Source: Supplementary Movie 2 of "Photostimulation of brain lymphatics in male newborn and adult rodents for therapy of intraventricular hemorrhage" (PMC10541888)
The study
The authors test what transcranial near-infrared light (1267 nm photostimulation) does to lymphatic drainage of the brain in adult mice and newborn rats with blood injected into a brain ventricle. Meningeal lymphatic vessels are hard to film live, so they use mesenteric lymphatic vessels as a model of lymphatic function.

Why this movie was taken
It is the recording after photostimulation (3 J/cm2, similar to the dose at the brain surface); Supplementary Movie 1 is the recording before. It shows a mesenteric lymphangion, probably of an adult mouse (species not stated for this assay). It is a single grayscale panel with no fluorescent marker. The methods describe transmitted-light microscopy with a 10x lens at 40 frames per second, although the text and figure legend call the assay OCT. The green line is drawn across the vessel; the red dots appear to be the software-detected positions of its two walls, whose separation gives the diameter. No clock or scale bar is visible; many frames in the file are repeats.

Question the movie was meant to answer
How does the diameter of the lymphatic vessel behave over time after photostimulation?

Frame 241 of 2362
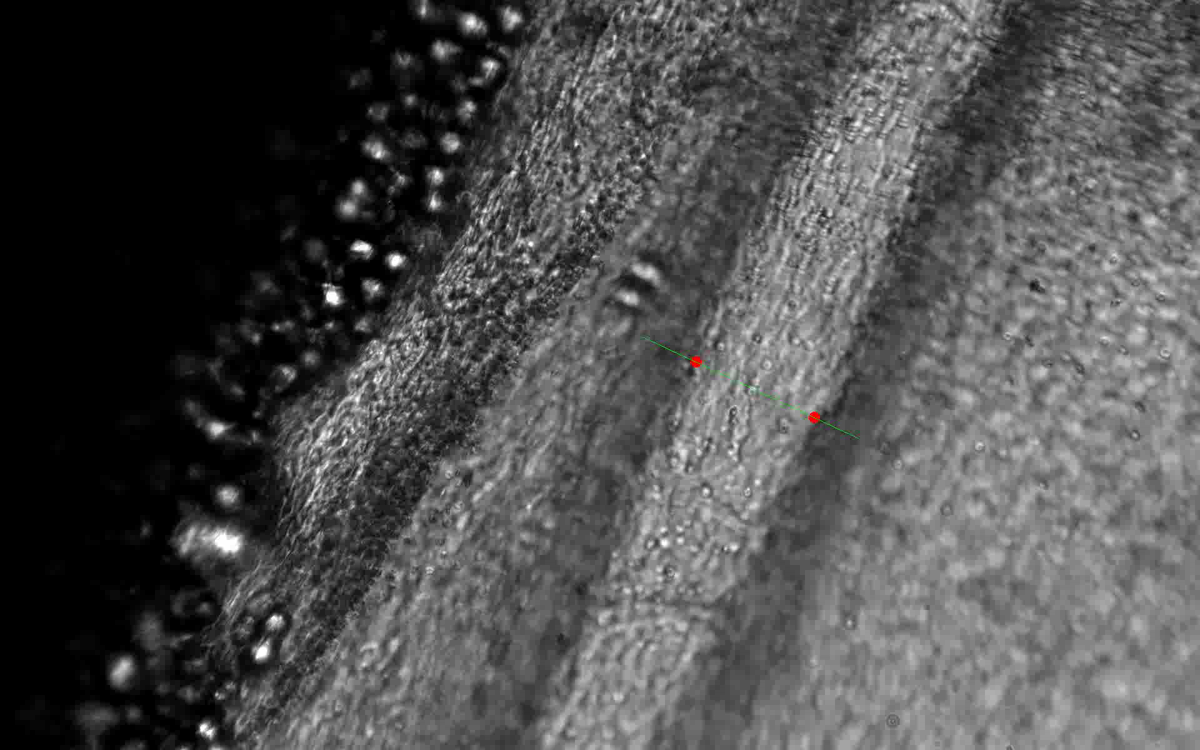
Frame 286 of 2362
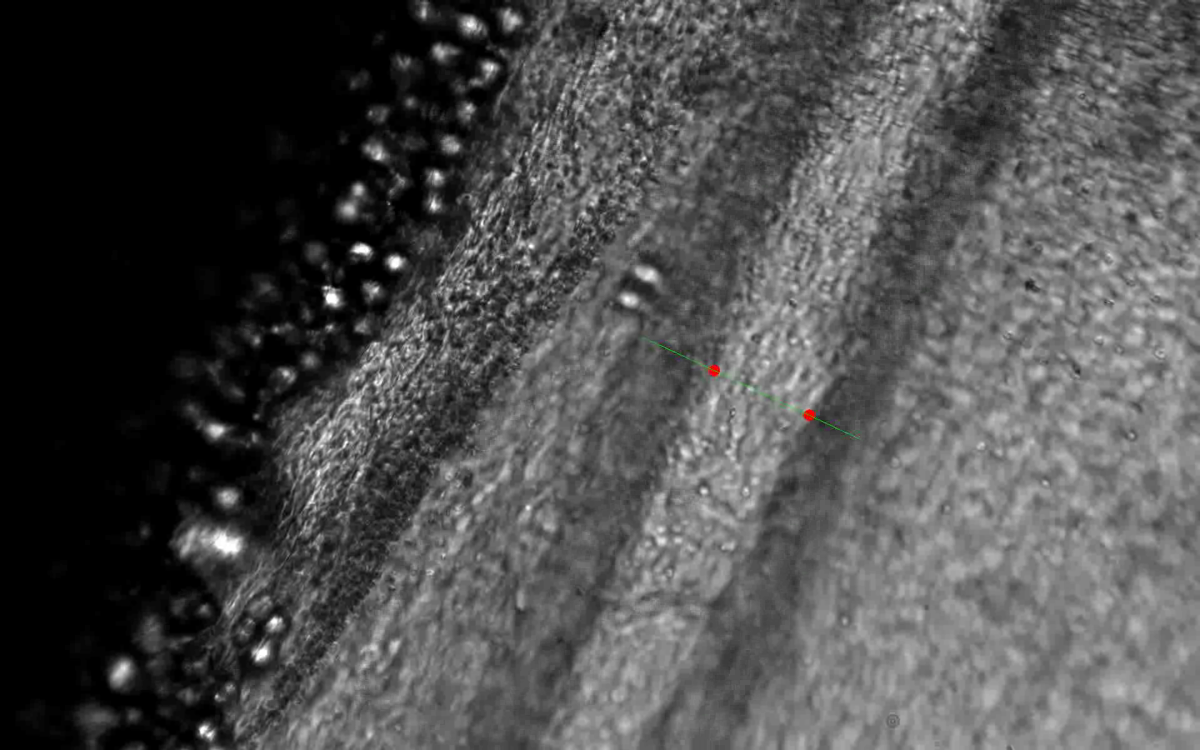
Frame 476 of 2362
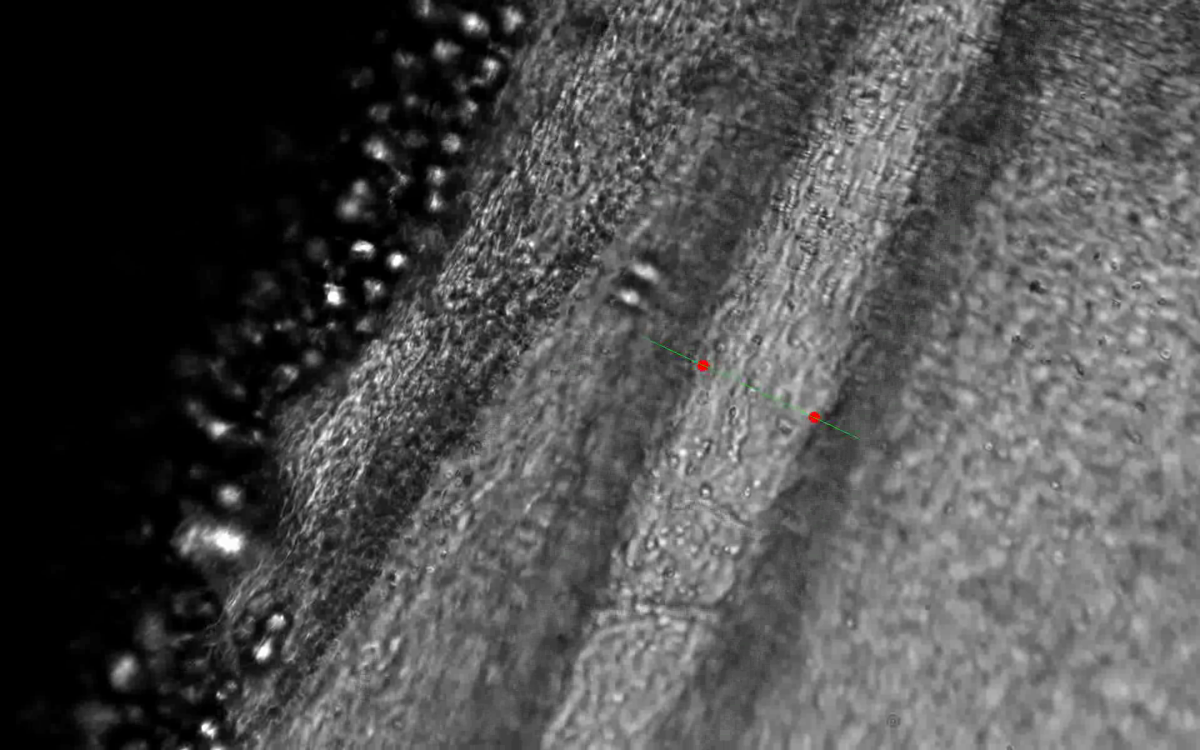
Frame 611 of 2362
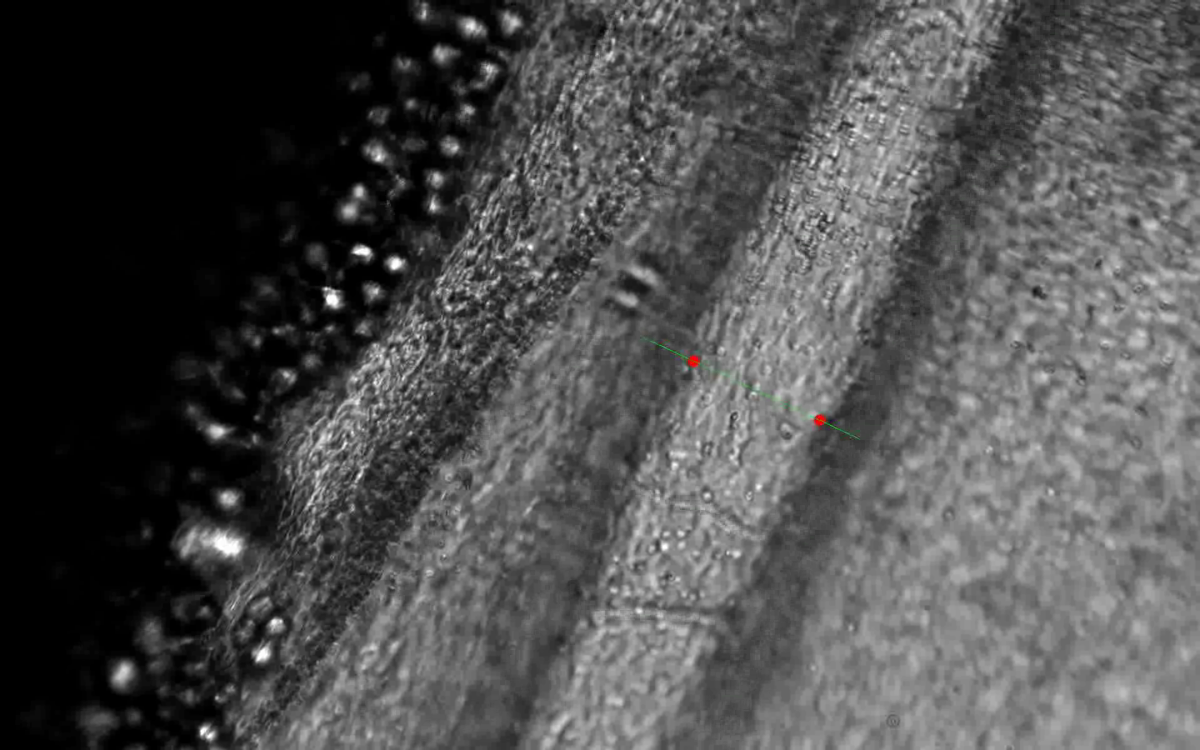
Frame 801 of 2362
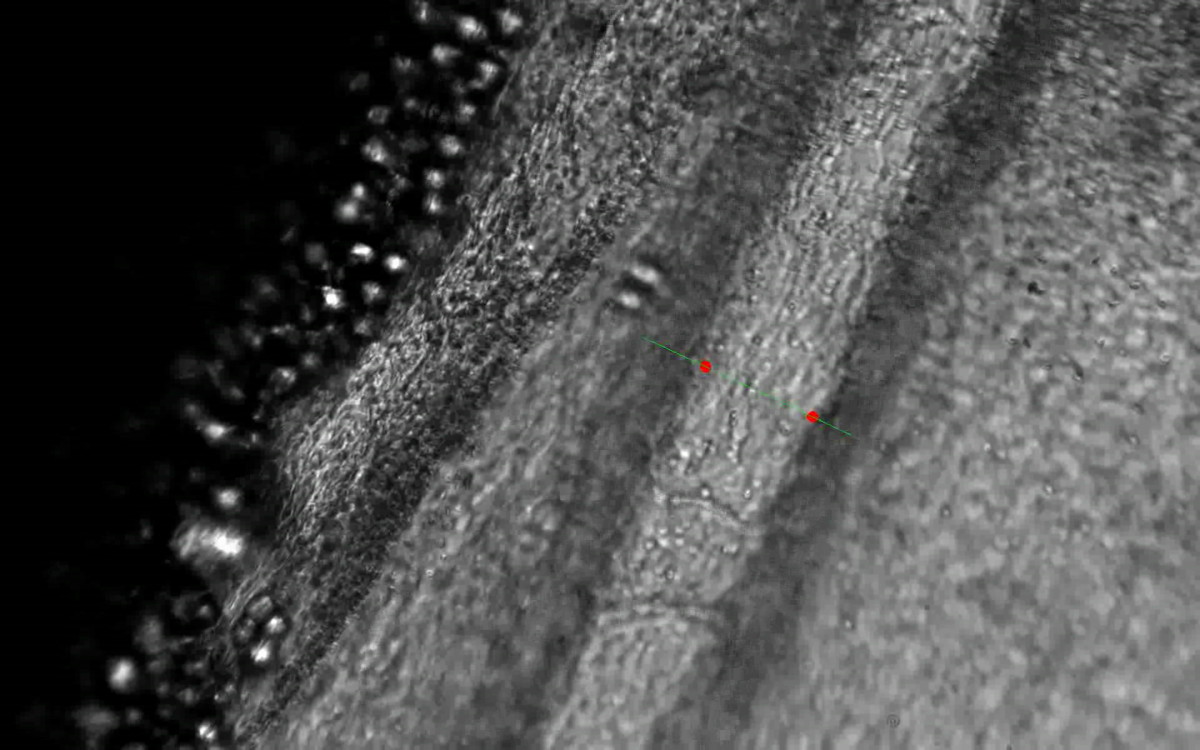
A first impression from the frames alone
Relaxation gets slower from beat to beat while contractions get deeper. The frames show that at similar delays after onset the lumen is less recovered in later beats. About 240 file frames after onset, marker width is roughly a tenth below starting rest in beat 1 (frame 476), about 15% below in beat 2 (1012-1021), and a little over 20% below in beats 3 and 4 (1619, 2226). About 300-315 frames after onset, beat 1 is back at rest (540) and beat 2 nearly so (1079), while beats 3 and 4 are still over a tenth below starting rest (1686, 2293). The visible lumen is also slimmer at 1619 and 2226 than at 476. Onset intervals lengthen over the same record (about 540, 590, 610), so a longer contraction and relaxation may take up part of the longer cycle. If real, the pump is not at steady state after the light: calcium removal, crossbridge detachment or filling pressure could be changing. That mechanism is inference. A mean diameter or amplitude would miss this. Marker edge-switching and tissue drift add error, and there are only four beats.

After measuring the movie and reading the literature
Lymph vessel reopens more slowly in some beats
In one recording of four squeezes, a pumping lymph vessel took longer to reopen fully after the second and third squeezes than after the first and rested slightly narrower each time, but the fourth partly broke the trend and nothing ties it to the light treatment.

What cannot be tested comes first: there is no sham vessel, no pre-light beat, no timestamps, and no pressure, flow, calcium or voltage. The evidence is one vessel and four beats, so cause is open.

The question was whether this lymphangion reopens more slowly, and squeezes deeper, with each beat. The software dots repeat the reader's numbers (0.8, 4.6, 14.9, 14.9% narrower 310 frames after onset), but they jump between wall textures. I therefore measured recovery without them. By whole brightness profile, 80% recovery takes 261, 309, 349 and 321 frames: later in beat 2 than 1, and in 3 than 2, at 8 of 8 levels. Because profiles can be fooled by drift, I also measured stretch of wall texture, which ignores sideways drift. At the 4 of 8 levels where it worked, the deficit against starting rest grew from beat 1 to 2 and from 2 to 3 at 4 of 4. Resting width also fell by 3-5% before beat 4.

Several results go against a simple progression. Beat 4 reaches 50% and 80% recovery sooner than beat 3 at 8 of 8 levels, though its 80% point is still later than in beat 1 at 8 of 8. Against each beat's own rest, beat 3 exceeds beat 2 at 3 of 4 levels and beat 4 exceeds beat 3 at none. In frames 1-150 the vessel is still widening, starting 1.7-10% narrow; if that is the tail of an unseen beat, beat 1 may simply be the fast one. Deepening is mostly beat 4 (25, 25, 25, 35%), although one tracked line deepens steadily.

The likeliest reading, inferred, is ordinary unsteady pumping: the vessel refills against less inflow or more tone. A muscle-intrinsic change is possible, since ERG channel block lengthens relaxation, slightly raises amplitude and lowers frequency (PMC10492848), but the quick half-recovery of beat 4 argues against a steady one.

The source paper plots this very trace in Fig. 3c, with the slower late recovery and the deeper fourth beat, and says only that contraction increased. Its four-point median filter leaves edge-switch steps that should not be read as diameter changes. The nearest work I opened, vmeasur (PMC9787391), already measures refilling beat by beat in mesenteric lymphatics and finds it incomplete and variable. What is left as new is one vessel, after light, whose late recovery lengthened over three beats. Its main use is caution in reading relaxation from Fig. 3c.

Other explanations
(1) Muscle-intrinsic change (longer action potential, slower calcium removal): about 20%. For: ERG channel block gives longer half-relaxation, slightly larger amplitude and lower frequency together (PMC10492848). Against: beat 4 half-recovery is back at the beat 1 value; no calcium or voltage record.
(2) No trend, only beat-to-beat scatter in which beat 1 happened to be fast: about 12%. For: three steps only, beat 4 reverses 50% and 80% recovery at 8/8 levels, and the vessel was still widening at frames 1-150, possibly the slow tail of an unseen beat. Against: beats 2-4 all have later 80% recovery than beat 1 at 8/8 levels.
(3) Drift or focus: about 4% as main cause. For: tissue shifts about 8 px down and 5 px right between about frames 850 and 1400; the vessel blurs when contracted; motion along the vessel is not corrected by the stretch test. Against: texture stretch, unaffected by sideways drift, still shows the tail at 4/4 usable levels.
(4) Marker edge-switching as main cause: about 2%. It distorts the dots but the tail persists without them.
(5) Uneven frame timing: about 2%. No timestamps. Fig. 3c onsets (about 2.6, 9.0, 16.1, 23.4 s) fit a constant 84 file frames/s, but the figure may share the same clock. The 12-frame cadence is probably compression and not evidence.

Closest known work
Nearest: PMC9787391 (passages opened). vmeasur reports relaxation duration (3.61 +/- 1.00 s), filling speed and percent re-filling (93 +/- 7%) over four contractions of a mesenteric vessel, and in an example video notes a last contraction longer at similar amplitude. Same: beat-to-beat variation and incomplete refilling in mesenteric lymphatics. Differs: dye and low magnification, the duration singled out was contraction, no slowing sequence, no light.
PMC10492848 (passages opened): ERG block in pressurised rat and human mesenteric lymphatics prolongs half-relaxation and lowers frequency, with slightly greater amplitude in rat. Differs: drug steady states, not successive beats.
PMC7378550 (passages opened): SERCA uptake needed for relaxation and filling; not this sequence. PMC3978029 (passages opened): ROCK sets tone and amplitude; no such sequence in the passages read.
PMC10721782, PMC12686585, PMC8950470 (light): search openings only.
Left as new: only that in one vessel filmed after 1267 nm light the late recovery lengthened over beats 1-3.

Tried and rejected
Dynamic-programming wall tracing switched edges like the authors' tool. Several single-line tracks slipped, for example 240/163, 240/202, 40/229, -190/99, and were not used. Texture stretch failed through contraction at many levels and was not used at -190, -120, 170 and 300, where the match or tracking broke (for example beat 3 deficit 0.8% at level 170 and -8.1% at -120); 4 of 8 levels are therefore untested by it, and peak amplitudes from it are unreliable. Breathing-like motion was too irregular for a clock; the 12-frame cadence was rejected. Movie 1 was rejected as a control for relaxation because it has only a small early dip.

